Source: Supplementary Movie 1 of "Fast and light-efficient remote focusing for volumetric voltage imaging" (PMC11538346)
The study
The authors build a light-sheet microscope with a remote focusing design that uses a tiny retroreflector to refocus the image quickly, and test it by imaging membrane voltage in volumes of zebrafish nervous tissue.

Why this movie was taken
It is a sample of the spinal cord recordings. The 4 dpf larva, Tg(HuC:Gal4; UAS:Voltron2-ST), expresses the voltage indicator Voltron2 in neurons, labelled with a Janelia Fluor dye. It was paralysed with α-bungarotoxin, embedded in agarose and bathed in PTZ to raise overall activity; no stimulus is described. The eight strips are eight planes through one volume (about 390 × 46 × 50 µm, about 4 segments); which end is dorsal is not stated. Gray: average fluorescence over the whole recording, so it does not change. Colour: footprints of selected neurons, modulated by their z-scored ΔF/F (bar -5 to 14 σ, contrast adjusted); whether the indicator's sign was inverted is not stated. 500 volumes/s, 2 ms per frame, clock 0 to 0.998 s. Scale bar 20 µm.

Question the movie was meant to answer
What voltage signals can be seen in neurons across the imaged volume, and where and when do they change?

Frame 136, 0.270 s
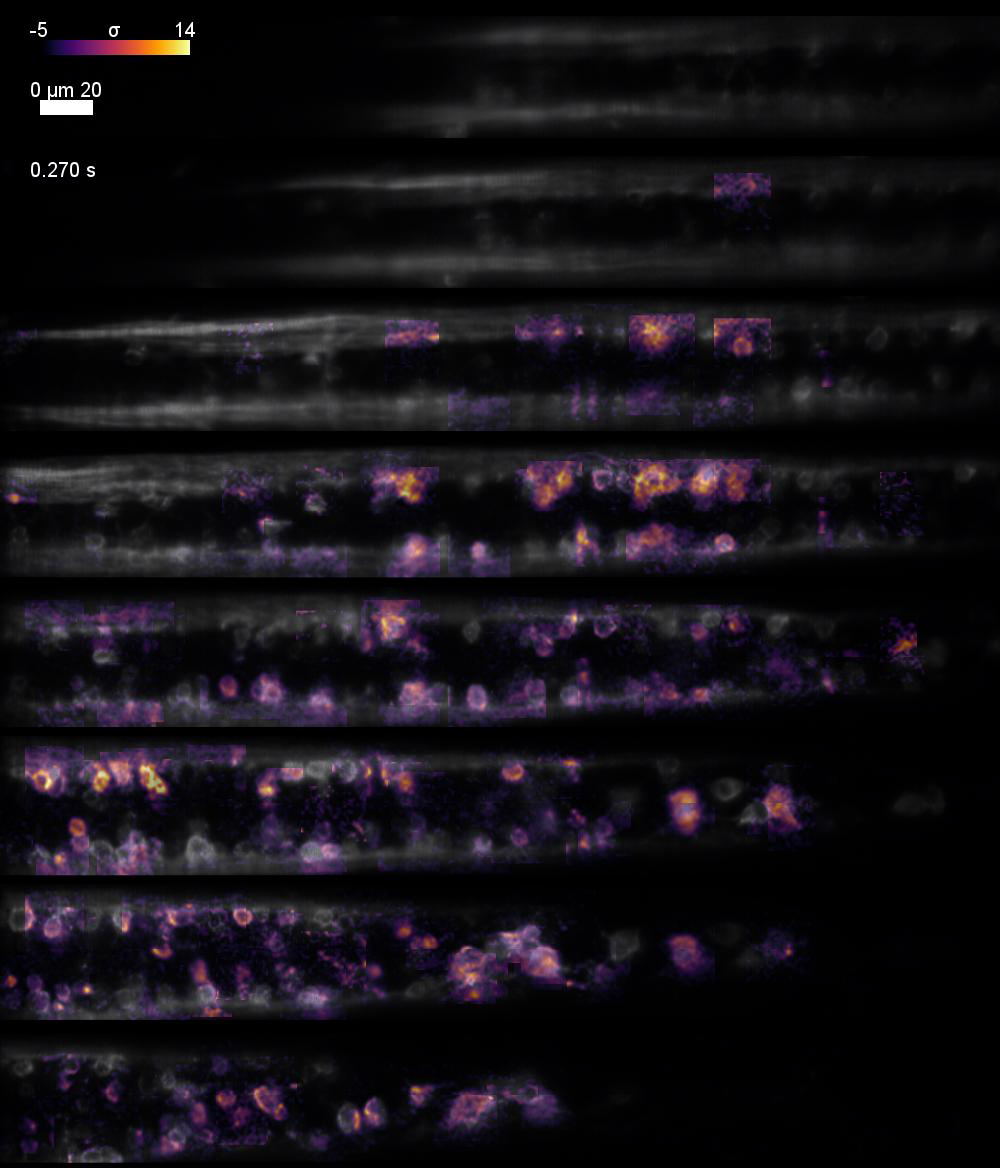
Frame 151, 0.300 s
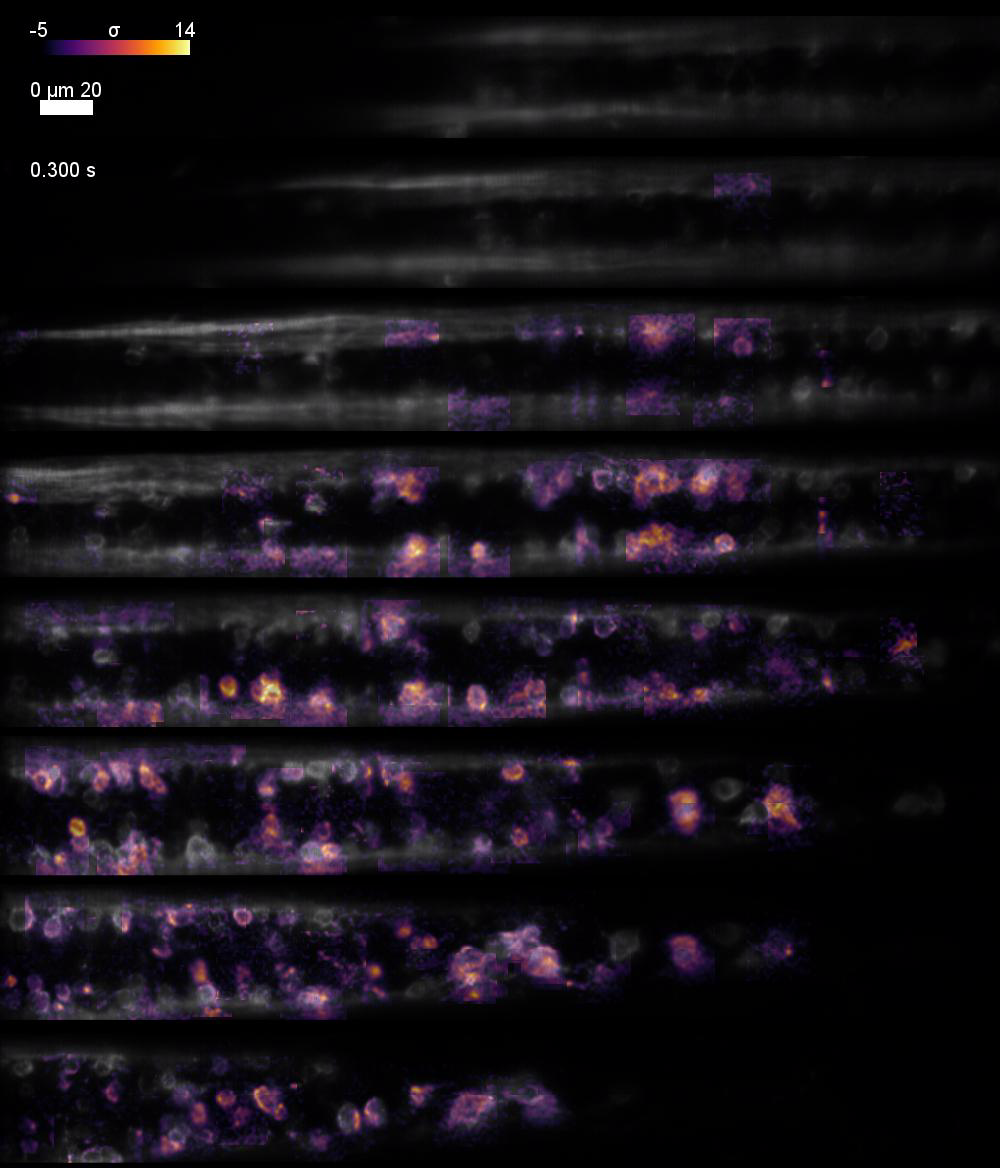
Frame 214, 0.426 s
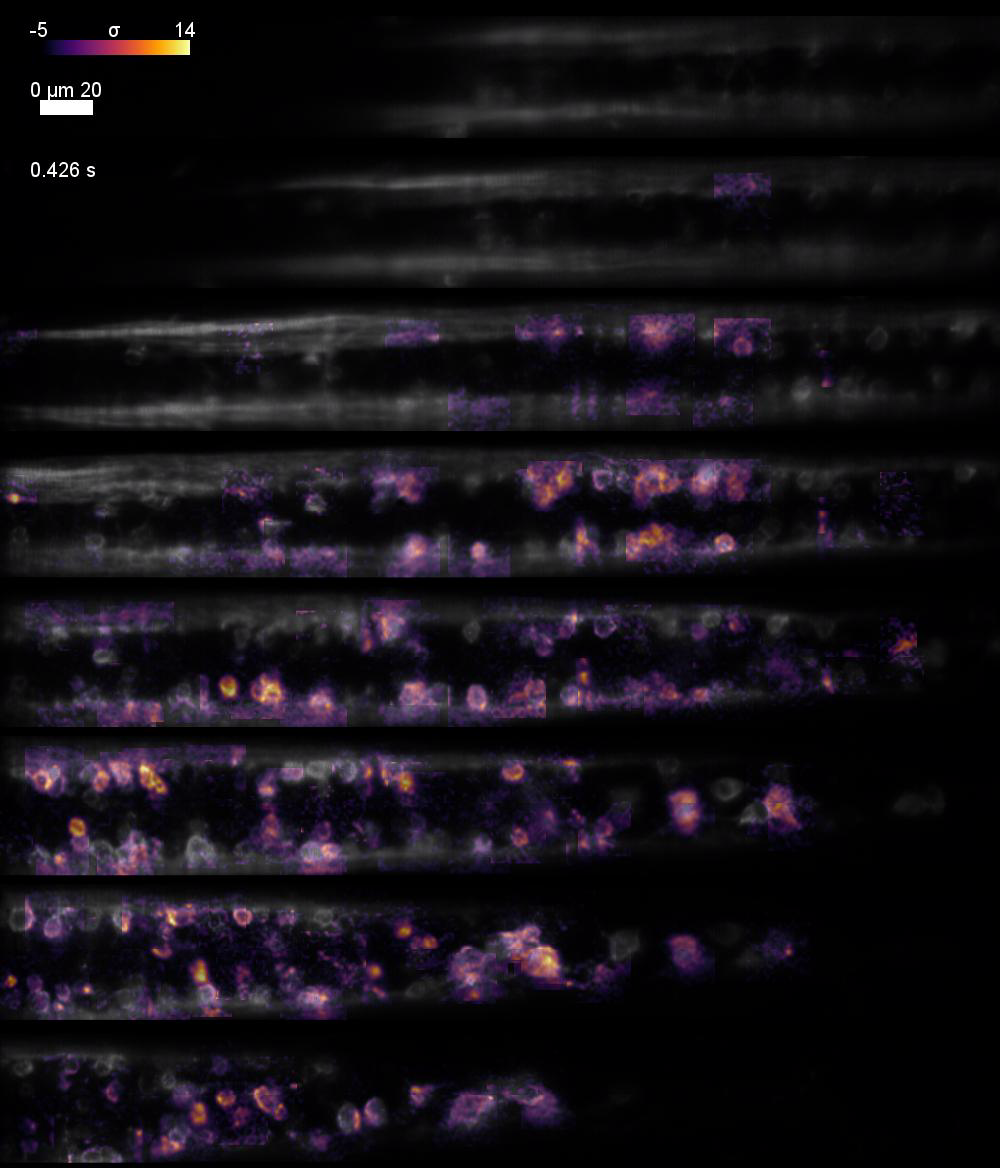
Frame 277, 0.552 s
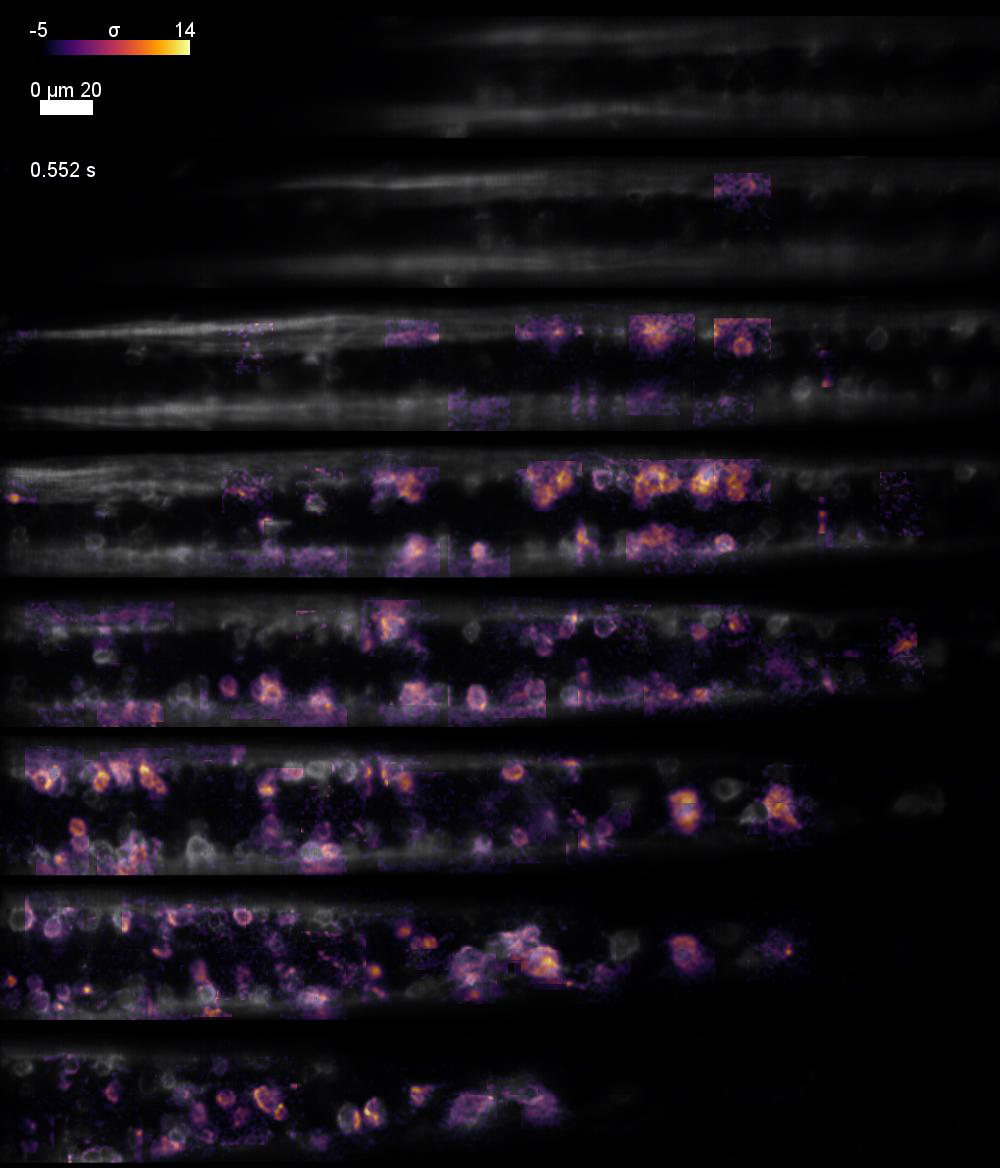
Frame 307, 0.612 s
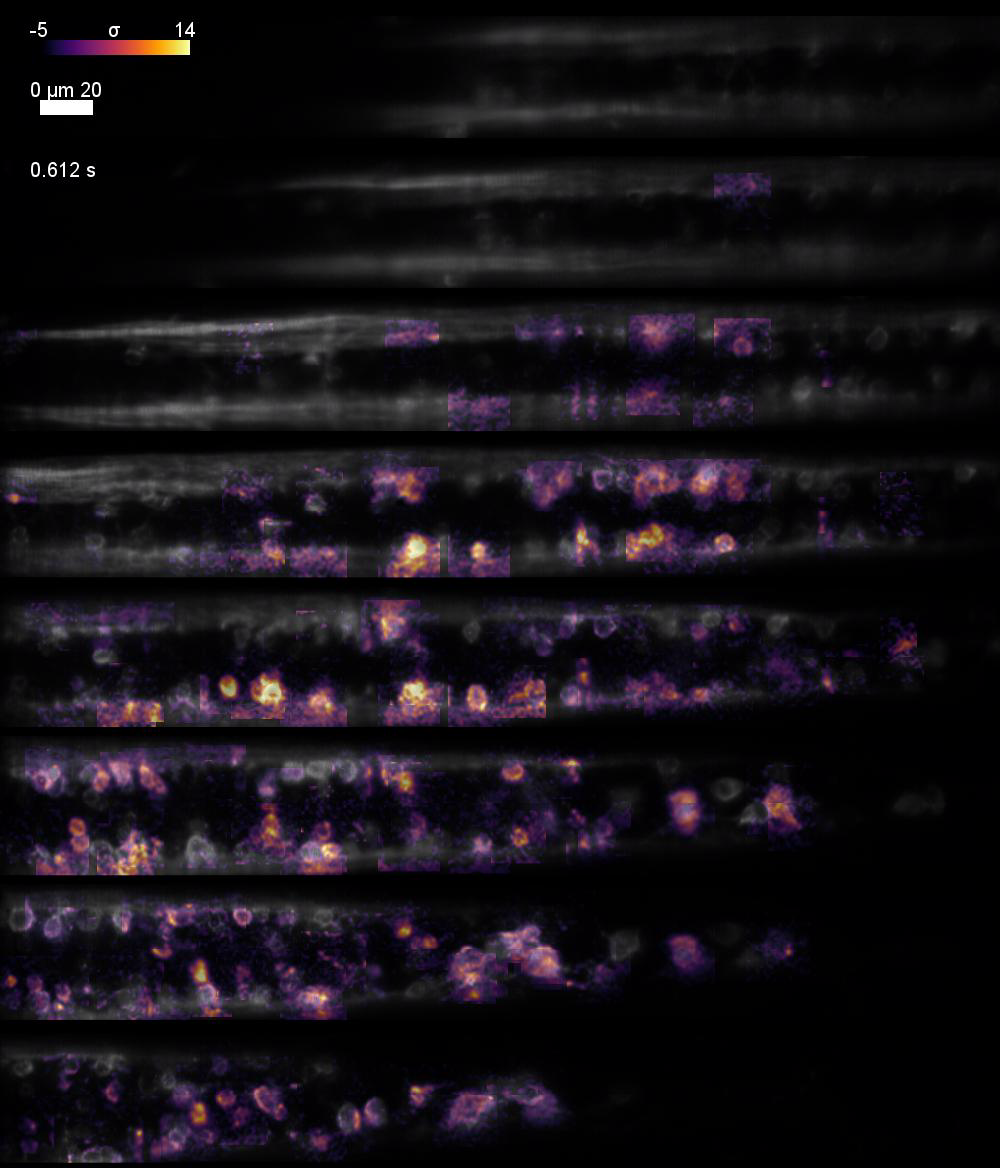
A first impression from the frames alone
The slowing of the rhythm comes with an exchange of active neurons, not a uniform fall in amplitude. Frames: as the cycle lengthens from about 32-36 ms to 64-78 ms, many first-side cells that dominate the fast cycles hardly rise, while the fifth-plane pair swings more than in most fast cycles. The weak cells return in the broad bursts near 0.614, 0.764 and 0.880 s. Knowledge: other larval work describes speed-dependent recruitment of spinal interneurons and motor neurons. Inference: this one volume may show speed modules engaging and disengaging cell by cell within a few cycles, including subthreshold voltage. A pair that gains amplitude as overall drive falls is hard to explain by a single excitability ranking and suggests it is released from inhibition or has a preferred frequency.

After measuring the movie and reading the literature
Some spinal neurons resist a slowing swim rhythm
As the left-right swimming-like rhythm in one paralysed zebrafish larva slowed from about 33 to about 70 ms per cycle, 6 of 15 rhythmic neurons on one side of the spinal cord weakened while 2 of 15 grew stronger, which fits slow and fast swimming circuits already described by others.

Tests that could not be run come first: there is one bout in one fish, no return of the fast rhythm, no ventral-root recording and no cell marker, and crosstalk cannot be tested in a movie of painted footprints. The possible replicate, the other side of the cord, came out against the exchange: 0 of 14 cells rise there.

When larval zebrafish swimming slows, electrode studies show that some spinal cells leave and others join. In this movie the two sides alternate. On the lower side bursts come every 28-40 ms at first and every 64-76 ms from about 0.23 s. Of 15 active lower-side ROIs, 6 prefer fast cycles and 2 prefer slow ones. Three fast cells fall from 7-12 to 1-3 noise units, while pair cell A rises from 2.3 to 7.0 and a plane-6 cell from 2.5 to 9.0. The other pair cell, B, keeps its amplitude (p=0.35). The joint pattern has p=0.005 under shuffling at every threshold tried; the slow cells alone range from p=0.29 to 0.005 by threshold. The fast cells return in the late broad bursts.

The best explanation is known speed-dependent recruitment. A uniform loss of excitability does not fit the lower side, though it would fit the upper side. The first reader's stronger claim, that the pair gains amplitude as drive falls, is only partly right. Across fast and weak cycles A does oppose the fast cells (rho -0.65, p=0.04). But A and B also fire strongly with the fast cells in all four broad bursts, and once the fast cycles are left out A follows drive (beta 0.83) and not cycle duration (-0.17). A preferred frequency is therefore not shown; what is seen is that A and the plane-6 cell are weak during one block of fast cycles. That block is first in time, so adaptation remains a rival, although the near-maximal opening burst argues against warm-up alone. Whether inhibition or lack of time holds A down is untested; A shows no special hyperpolarisation between fast bursts.

The source paper does not report this: its text mentions oscillating and spiking cells, Fig. 3c omits the pair, Fig. S4 is too coarse, and biology was declared out of scope. The nearest known result is PMC11407768, with exclusively slow, exclusively fast and all-speed V2a cells; PMC6531463 gives a mechanism for silencing slow cells, and PMC8921517 another class that leaves at higher speed. What is left as new is only the simultaneous, cycle-by-cycle view in a few unidentified cells.

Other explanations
1. Release from in-phase inhibition (mechanism, about 45%). For: V1 neurons silence slow-type cells in fast swimming (PMC6531463). Against: A's midpoints between fast cycles are not unusually hyperpolarised (5.9-7.2 on the display scale, versus down to 3.0 in slow cycles). No conductance measured.
2. Too little time to depolarise in short cycles (mechanism, about 40%). For: A is weak only in short cycles. Against: no graded effect of duration outside them; the 0.764 s burst has a flanking interval of only 60 ms yet A's largest amplitude.
3. Change with time in the bout, not frequency (about 25%). Fast cycles all come first and never return, and the order-preserving test cannot go below p=0.1. Against warm-up alone: A and the plane-6 cell are near maximal in the opening burst at 0.032 s, then weak, then large.
4. Crosstalk or extraction (about 10%). The movie paints extracted traces, so leakage cannot be tested; A and B correlate 0.78. Against for the plane-6 cell: r 0.42-0.43 with the pair.
5. Uniform fall in excitability: against it on the lower side (joint p=0.005); not rejected on the upper side (0 of 14 rise).
6. Display ceiling at 14 sigma: compresses B and some fast cells; cannot make opposite signs.

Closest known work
Nearest: PMC11407768 (passages opened). Patch recordings in larval zebrafish: V2a-D cells fire exclusively at slow (<35 Hz) or fast speeds, slow V2a-D are silenced at fast speeds, V2a-B fire at all speeds. Same: A and the plane-6 cell resemble the slow kind, B the broad kind. Differs: single identified cells with a ventral-root reference, whereas here unidentified cells are seen together, under PTZ, slowing to about 14 Hz.
PMC6531463 (passages opened): V1 neurons suppress slow-type V2a and motor neurons in fast swimming; fast motor neurons fall silent in slow swimming.
PMC8921517 (passages opened): MCoD cells are active in slow swimming, de-recruited in faster swimming and fire slightly before nearby motor bursts. It cites McLean et al. 2008, 'Continuous shifts in the active set of spinal interneurons during changes in locomotor speed', not opened.
PMC13016137 (passages opened): review of voltage imaging; spinal oscillating and non-oscillating cells, alternation, V3; no such exchange in the passages seen.
Abstracts only: PMC5499942, PMC6744451, PMC8966775.
Left as new: only that both behaviours are seen simultaneously, cycle by cycle, in one imaged volume.

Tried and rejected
Claim that slow cells track cycle duration: withdrawn, because the coefficient vanishes without the fast block (A -0.17, B 0.18, plane-6 0.15; n=9). Filtering test: fast cells predict A with cross-validated R2 0.48 and B 0.68, similar to fast cells predicting each other (0.39-0.83), so it does not separate A or B; plane-6 cell 0.29, plane-4 cell 0.03. Upper-side replicate: 0 of 14. Matching the movie to Fig. 3c: no match by eye. Centre-of-mass timing in fast cycles was contaminated by the preceding cycle and discarded. Dorsoventral position not scored (tilted volume, orientation unstated). Cannot be run here: more bouts, return of a fast rhythm, ventral root, cell markers.

